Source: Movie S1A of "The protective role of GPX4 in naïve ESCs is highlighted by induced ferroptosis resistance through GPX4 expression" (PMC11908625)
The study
The authors compare mouse embryonic stem cells (ESCs) kept in two pluripotent states, naive and primed, and test how each responds when the antioxidant β-mercaptoethanol (bME), a routine additive in naive ESC medium, is left out.

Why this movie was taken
It is the control of a set of four time-lapse films (naive and primed ESCs, each with and without bME). It shows the naive line J1 with bME. Naive ESCs are normally grown on gelatin-coated dishes in serum medium with LIF and two inhibitors (of MEK1 and GSK3β). Single panel, transmitted-light images from a JuLI Stage live-cell imager; no fluorescent marker. The printed clock (hours:minutes:seconds, out of 72 h) runs from 0 to 42 h in the usable frames; distinct frames appear to be about 1 h apart. Scale bar 183 µm.

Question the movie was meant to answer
How do naive ESCs look and behave over time in medium containing bME, as a reference for the films without it?

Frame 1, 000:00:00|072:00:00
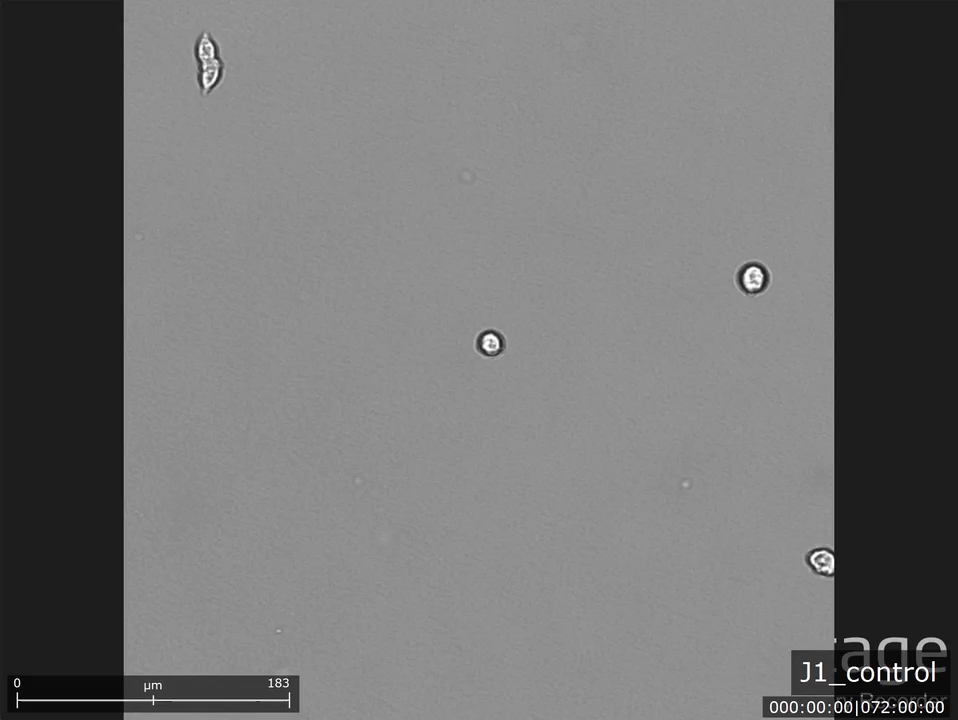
These are J1 mouse ESCs, naive pluripotent cells that self-renew as long as LIF, acting through STAT3, and the two inhibitors hold them there: blocking MEK1 damps the ERK signal toward differentiation, and blocking GSK3β stabilises β-catenin. In other work, ESCs double roughly every 12–14 h [PMC5658514] and, bound by E-cadherin, pile into compact domed colonies on gelatin. Fast growth needs cysteine for protein and glutathione, but medium supplies mostly oxidised cystine; bME is known to help by forming a mixed disulfide with cysteine that cells import readily. With bME present, this film sets the baseline of attachment, division and survival for the films without it.

At time zero the culture is sparse and probably recently plated as a near-single-cell suspension. Two isolated cells are still rounded, their tall bodies refracting strongly, so they have barely spread on the substrate; rounding for mitosis or poor health could look the same in one frame. A third body is cut off by the field's edge, so its shape cannot be judged yet. The fourth is tapered, waisted and already attached, either one elongated cell or two recent sisters in close contact. No colony exists yet, and transmitted light cannot report redox or pluripotency state.

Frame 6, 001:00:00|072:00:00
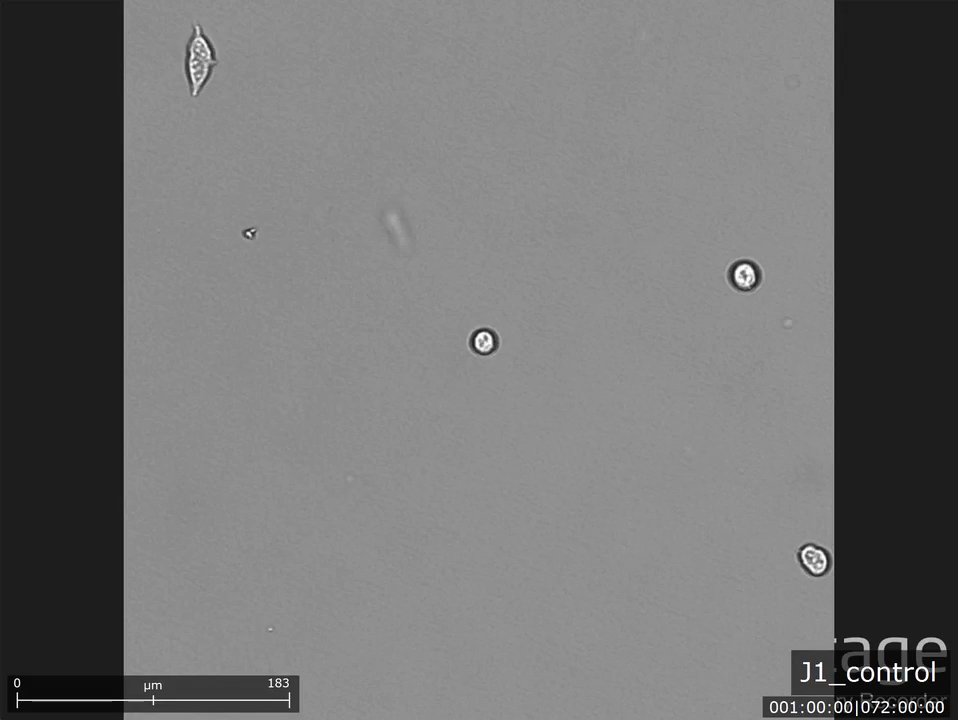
The attached, tapered body is strengthening its grip on the substrate, while the isolated cells lag behind. Its waist has largely filled in, its tapered ends reach farther, a small spike protrudes from one flank, and it refracts less strongly, so it has flattened. Probably actin-driven protrusions are anchoring through integrins to gelatin and adsorbed serum proteins. No boundary can be resolved inside it, so it is either a single elongated cell or two sisters pressed together by E-cadherin, and no division is evident.

The two isolated cells stay round and tall. A full hour without dividing makes mitosis less likely, favouring slow spreading or poor health. Both nearly keep their positions relative to the tapered body (the common displacement is the stage), so they are probably at least loosely held rather than floating.

The body at the edge, now fully in view, is a compact, slightly notched oval with no protrusions, so it has not yet spread; it might be two tightly joined cells.

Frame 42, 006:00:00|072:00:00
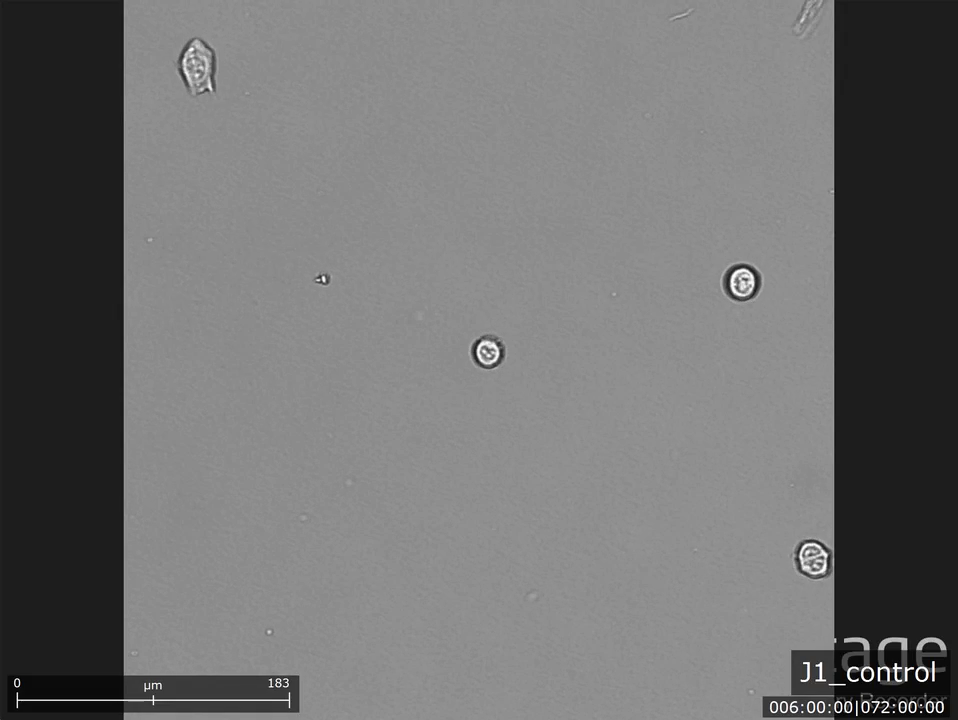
Over these five hours the cells enlarge and rework their contacts. The tapered body keeps testing the substrate: it puts out several pointed protrusions at 4 h, has withdrawn most of them by 5 h, and by 6 h is shorter and broader with a ragged rear margin. Such turnover probably reflects actin-driven extension on weak adhesions, countered by myosin contraction. No internal boundary can be made out, so it is probably a single large cell.

The edge oval shows a clear line across its middle from 5 h, supporting two tightly apposed cells. The notch at 1 h suggests they were already joined, though a division between hourly frames cannot be excluded. Small bleb-like bulges at 4 h do not progress to fragmentation.

Both isolated cells remain round but widen by about 15%, from roughly 15 to 17 µm and from 17 to 20 µm, and the central one has a slightly rougher rim. Growth before division is plausible, as is slight flattening or swelling; their persistence without fragmenting makes poor health less likely, but does not prove viability.

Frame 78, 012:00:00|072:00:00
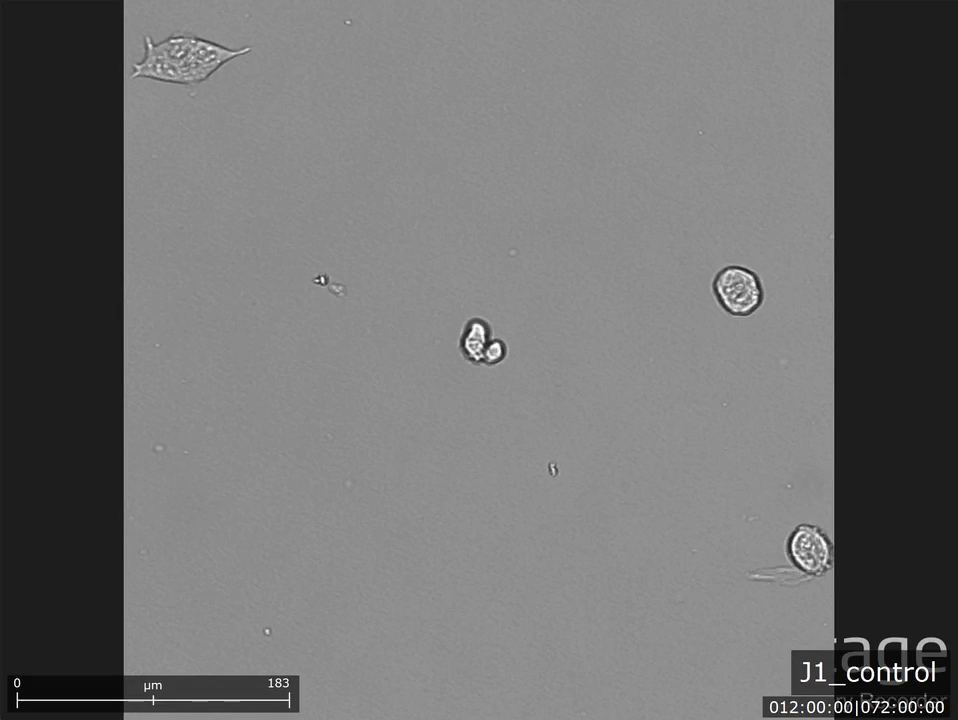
The culture has moved from settling to dividing, as expected of cycling naive ESCs. The cell near the right edge breaks into several bulging lobes at 7 h, resolves into a tall part beside a flatter one at 8 h, and is a broader, textured, compact body from 9 h. This fits cytokinesis with cortical blebbing, after which the daughters probably compact through E-cadherin; the quick recovery argues against apoptosis.

The tapered cell rounds into a tall two-lobed form at 8 h, then spreads by 9 h into a flat, spiky patch with about twice the footprint, which later elongates. That looks like mitotic rounding, division and re-adhesion of a single cell.

The central cell extends a small point at 9–10 h, rounds at 11 h and is now split into unequal lobes: probably a blebbing division, though early death is possible. The edge doublet puts out small lobes at one end at 7 h and loses its dividing line, spreads at 8 h, then recompacts larger, so a division there is possible but not resolved. A thin, ribbed strip about 40 µm long lies against its base from 10 h and swings by roughly a right angle within an hour, so it is probably loose, snagged material rather than a spread cell.

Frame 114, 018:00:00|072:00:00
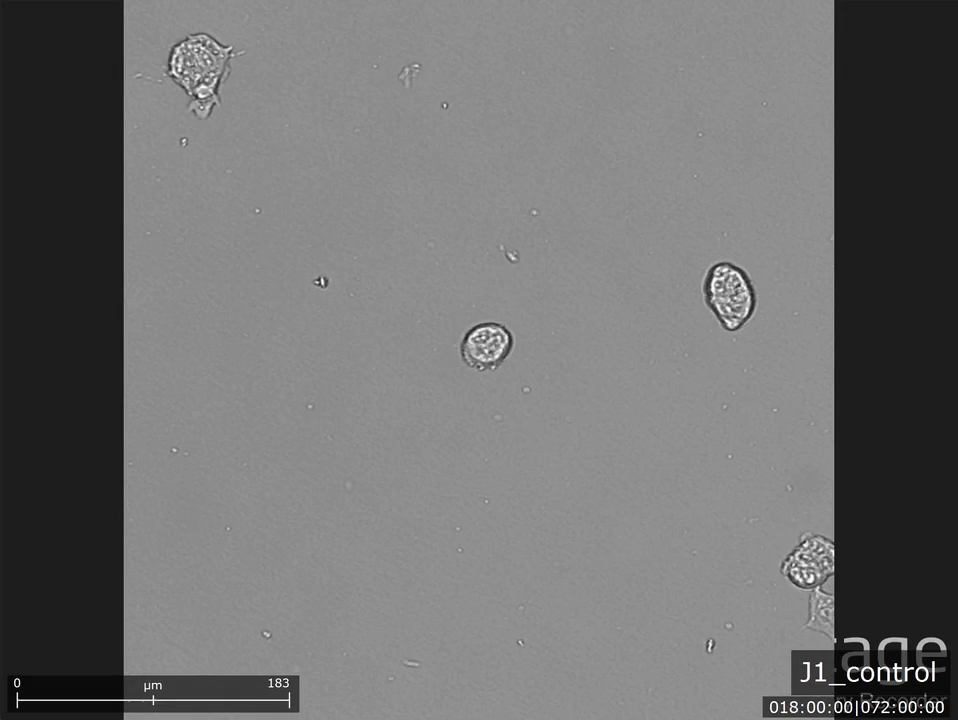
The culture appears to be entering another round of division, and daughters stay together, so small colonies are starting to form. The upper-left cells flatten into a broad patch through 16 h, round into bright lobes at 17 h, and by 18 h have recompacted, leaving thin retraction fibres and a small flat lobe. If their 8 h event was also a division, about 9 h separates the two, brisk even for ESCs, whose populations double in about 12–14 h. Rapid cycling is linked to a very short G1 in serum; MEK inhibition lengthens G1 with little change in overall pace [PMC5658514], so the interval alone does not reveal G1 length.

The edge doublet swells until 15 h and blebs violently at 16 h, with one bright, round lobe hanging from its lower flank. By 17 h a flat, textured cell occupies about that place, and the rest has recompacted by 18 h, so the flat cell is probably a daughter that spread, although migration from outside the field remains possible.

The cell that lobed at 7 h rounds at 16 h and then elongates, possibly dividing again, though I see no furrow. The central cell regains a broad, textured body by 14 h and keeps it, so early death now looks unlikely. Probably actomyosin drives the lobing, and E-cadherin then draws the daughters together.

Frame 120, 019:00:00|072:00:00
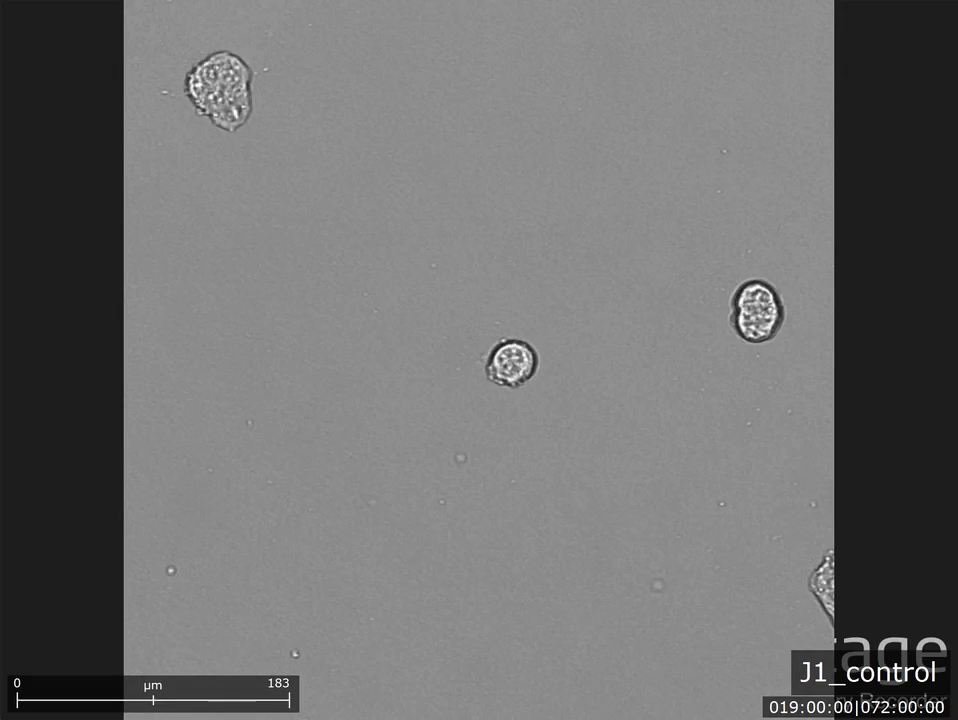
The newly divided cells appear to be spreading and tightening their shared contacts. The upper-left group has flattened: it refracts less, and the small lobe no longer stands apart, having merged into a smoother common outline. The retraction fibres are shorter and fainter; on the outer side a trace still runs between the body and a speck, probably an adhesion site that held while the body pulled in. This looks like post-mitotic re-spreading, with E-cadherin probably holding the cells together, although I cannot count them.

The cell near the right edge has done the reverse, drawing in its tapered end to become a tall oval with a shallow waist notch on one flank. That could be two compacted daughters from the suspected 16 h division or an early furrow; no full cleavage line is visible, so it remains unresolved.

The central cell keeps its rounded body and rough rim, with no new division. The edge doublet's visible part now looks flatter and angular, but a stage jump of nearly 20 µm has carried most of it, and its flat neighbour, out of view.

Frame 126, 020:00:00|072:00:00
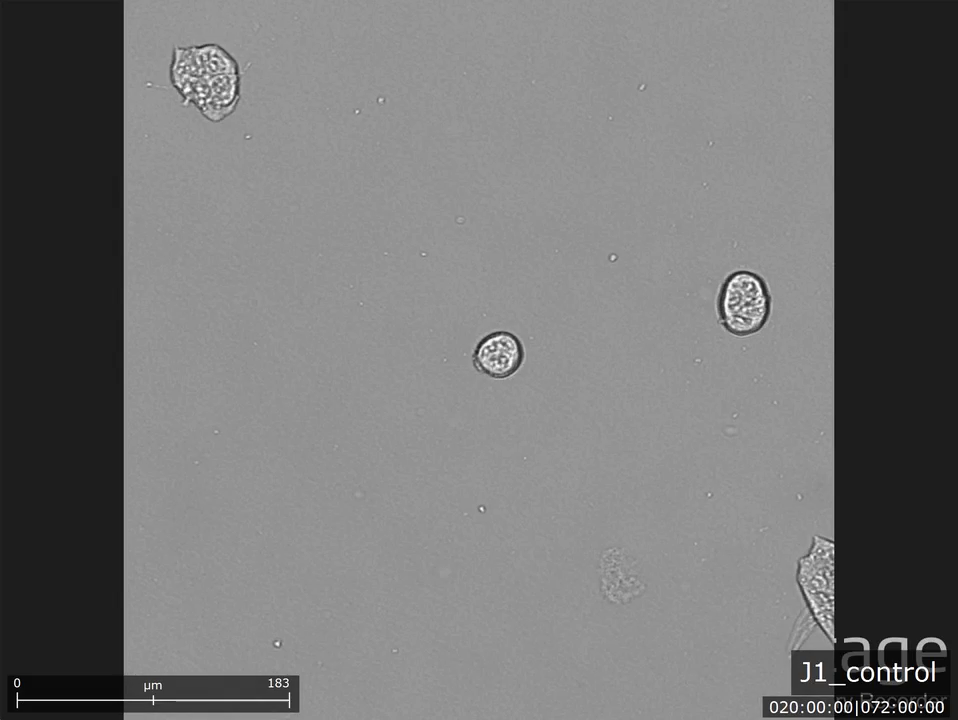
The small groups are consolidating, with compaction in some and spreading in others. The upper-left group now shows curved internal boundaries around several rounded units, so it probably contains several cells joined by E-cadherin. A fine strand still runs from it to the speck on its outer side, so that retraction fibre has stayed attached.

The oval near the right edge loses its waist notch without separating, which favours compacted daughters over an early furrow. The central body becomes smoother. By the scale bar both exceed 30 µm, large for single mouse ESCs, so each may be a compact cluster.

The cells at the lower edge, back in view, now form one continuous, flat, angular group, so the rounded doublet has spread and has probably joined its flat neighbour. The pale, ribbed strip at their margin resembles the one that swung beside them from 10 h, so it is more likely snagged material than a protrusion. A faint granular patch nearby lacks a cell border and was absent an hour ago; it is probably debris that has just settled, as the culture was probably disturbed when framing and illumination shifted around now.

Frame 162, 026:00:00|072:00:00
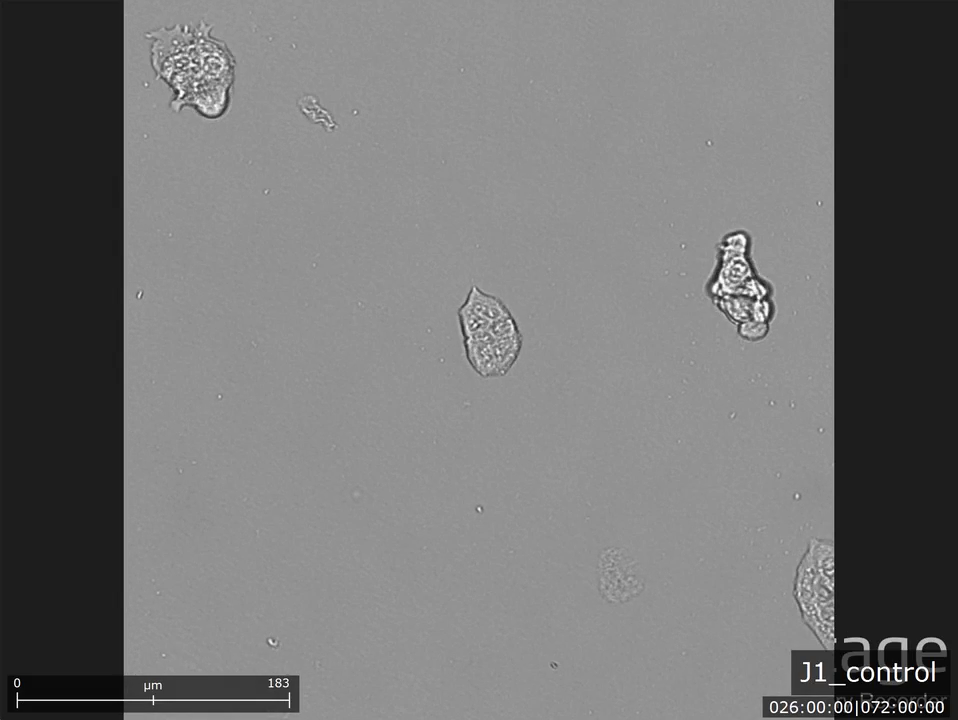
Another round of division appears to pass through every group, and the daughters rejoin rather than disperse. The central body lobes violently at 21 h, with one bulge on a thin neck, still blebs at 22 h, then re-spreads from 23 h into a flat, angular patch with internal boundaries, so it is now clearly multicellular. The upper-left group, in which about four units can be made out at 21 h, rounds at 24 h, lobes at 25 h and is already pushing out a ragged fringe. The lower-edge cells bleb briefly at 25 h and flatten again. The oval near the right edge stays tall until 24 h and is now lobed, its outcome still open.

Each group last lobed about 8–10 h earlier, which supports a short cell cycle, with sisters probably still roughly in phase. Four units in the upper-left group would fit one founder after two divisions. Cortical actomyosin contraction at cytokinesis probably drives the blebbing; recovery in three groups argues against apoptosis there.

The granular patch has not moved since it settled. The ribbed strip swings sideways at 21 h and is no longer distinct from the lower-edge margin by 26 h, unlike a protrusion anchored to the substrate.

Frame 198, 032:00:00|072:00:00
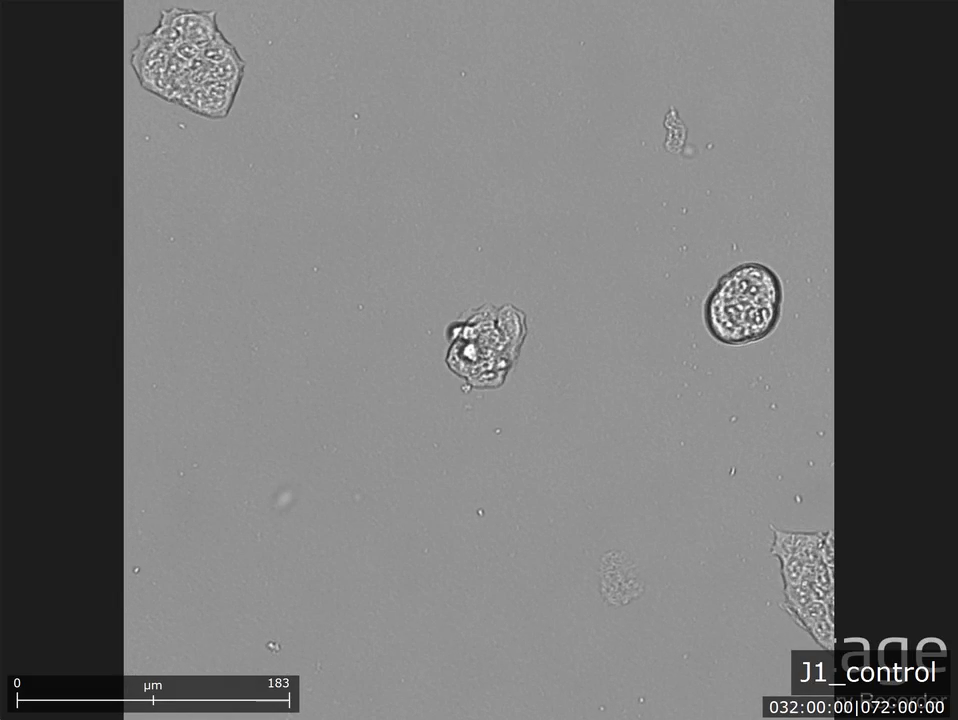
The groups are now growing as colonies, and in two of them cells appear to divide one or a few at a time. In the central group, tall lobes bulge from one flank at 29 h, settle by 30 h, and reappear at 31 h, while the remaining cells stay flat. The lower-edge group, which blebbed at 25 h, does so again at 28 h and flattens within an hour. Events this close together probably come from different cells, so sisters there have slipped out of phase. The upper-left and right-hand groups show no new tall lobes from 28 to 32 h, so near-synchrony may persist in them. Bright bodies remain in the central group at 32 h; they could be dividing cells or a dying one.

The upper-left group spreads into a wider sheet with many internal boundaries, whereas the lobed group near the right edge recompacts by 28 h into a largely smooth, tall cluster, settling its outcome as recovery. The same medium thus supports both flat and domed colonies, probably reflecting a different balance between cell–substrate adhesion and E-cadherin-coupled cortical tension.

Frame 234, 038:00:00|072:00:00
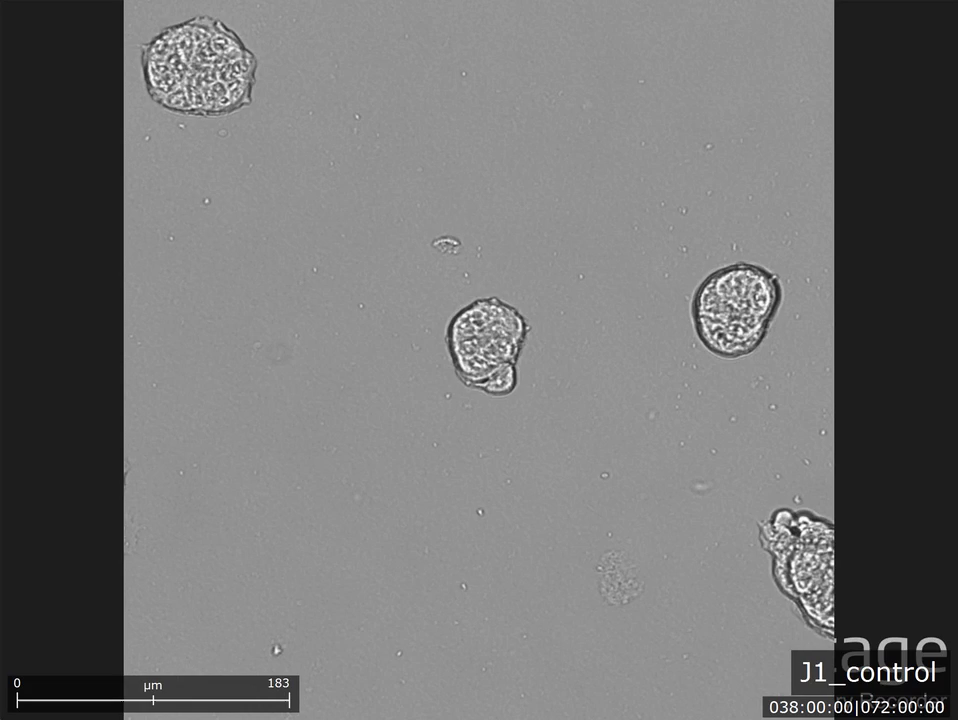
The colonies are shifting from spread sheets toward compact domes while their cells keep dividing. The upper-left colony lifts rounded cells at 33–34 h, about 8 h after its last episode, and re-spreads with pointed protrusions at 35 h, then draws into a rounder, thicker-rimmed body by 38 h. The central colony resorbs its bright bodies by 33 h, which favours dividing cells over a dying one. It then becomes a smooth oval, with a small rounded lobe, possibly a divided cell, at one end by 38 h.

The right-hand cluster blebs violently at 34 h, also about 8 h after its last episode, and needs until 37 h to smooth over, its footprint about a quarter larger at 38 h than at 33 h. Several overlapping divisions could explain the slow recovery; fragmentation does not follow. The lower-edge colony thickens and lobes at 37–38 h, its outcome open.

Flat and domed forms thus look more like interchangeable states than the fixed colony differences my last note implied. Probably, as contacts multiply, E-cadherin and cortical actomyosin tension overcome weak adhesion to gelatin.

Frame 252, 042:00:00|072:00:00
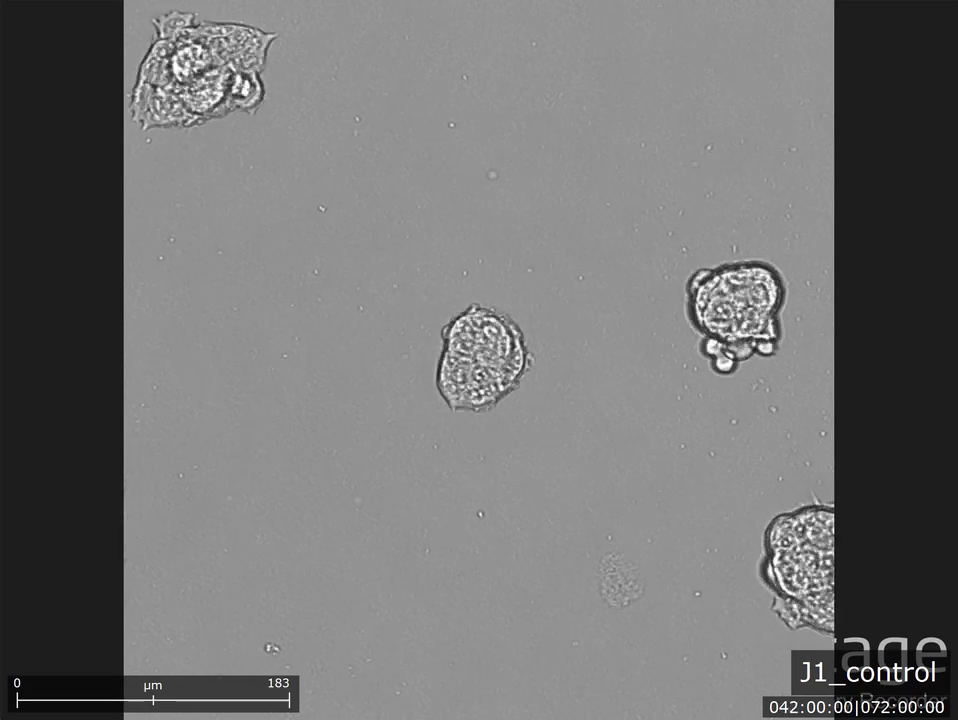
The colonies keep dividing while switching between domed and spread forms, so the shift toward domes in my last note was not a one-way maturation. The upper-left colony stays a smooth dome through 40 h, but by 42 h, about 9 h after its last episode, it is an angular sheet with pointed protrusions and tall, bright bodies on top. Probably rounding and dividing cells disturb the tension shared across the colony, letting their neighbours spread on gelatin.

The central colony's small lobe breaks into bright bodies at 39–40 h while a thin, veil-like margin spreads along one flank; by 42 h both have merged into a larger oval, which favours division and reincorporation over death. The lower-edge colony resorbs its blebs by 39 h and domes, but at 42 h its flank bulges again above a small flat lobe. The right-hand cluster blebs again at 42 h, about 8 h after its last episode. With no frame for 41 h, these last episodes may have begun earlier, and their outcomes are unseen.

No group has been lost over 42 h, so with bME the baseline is sustained growth with recoverable blebbing.

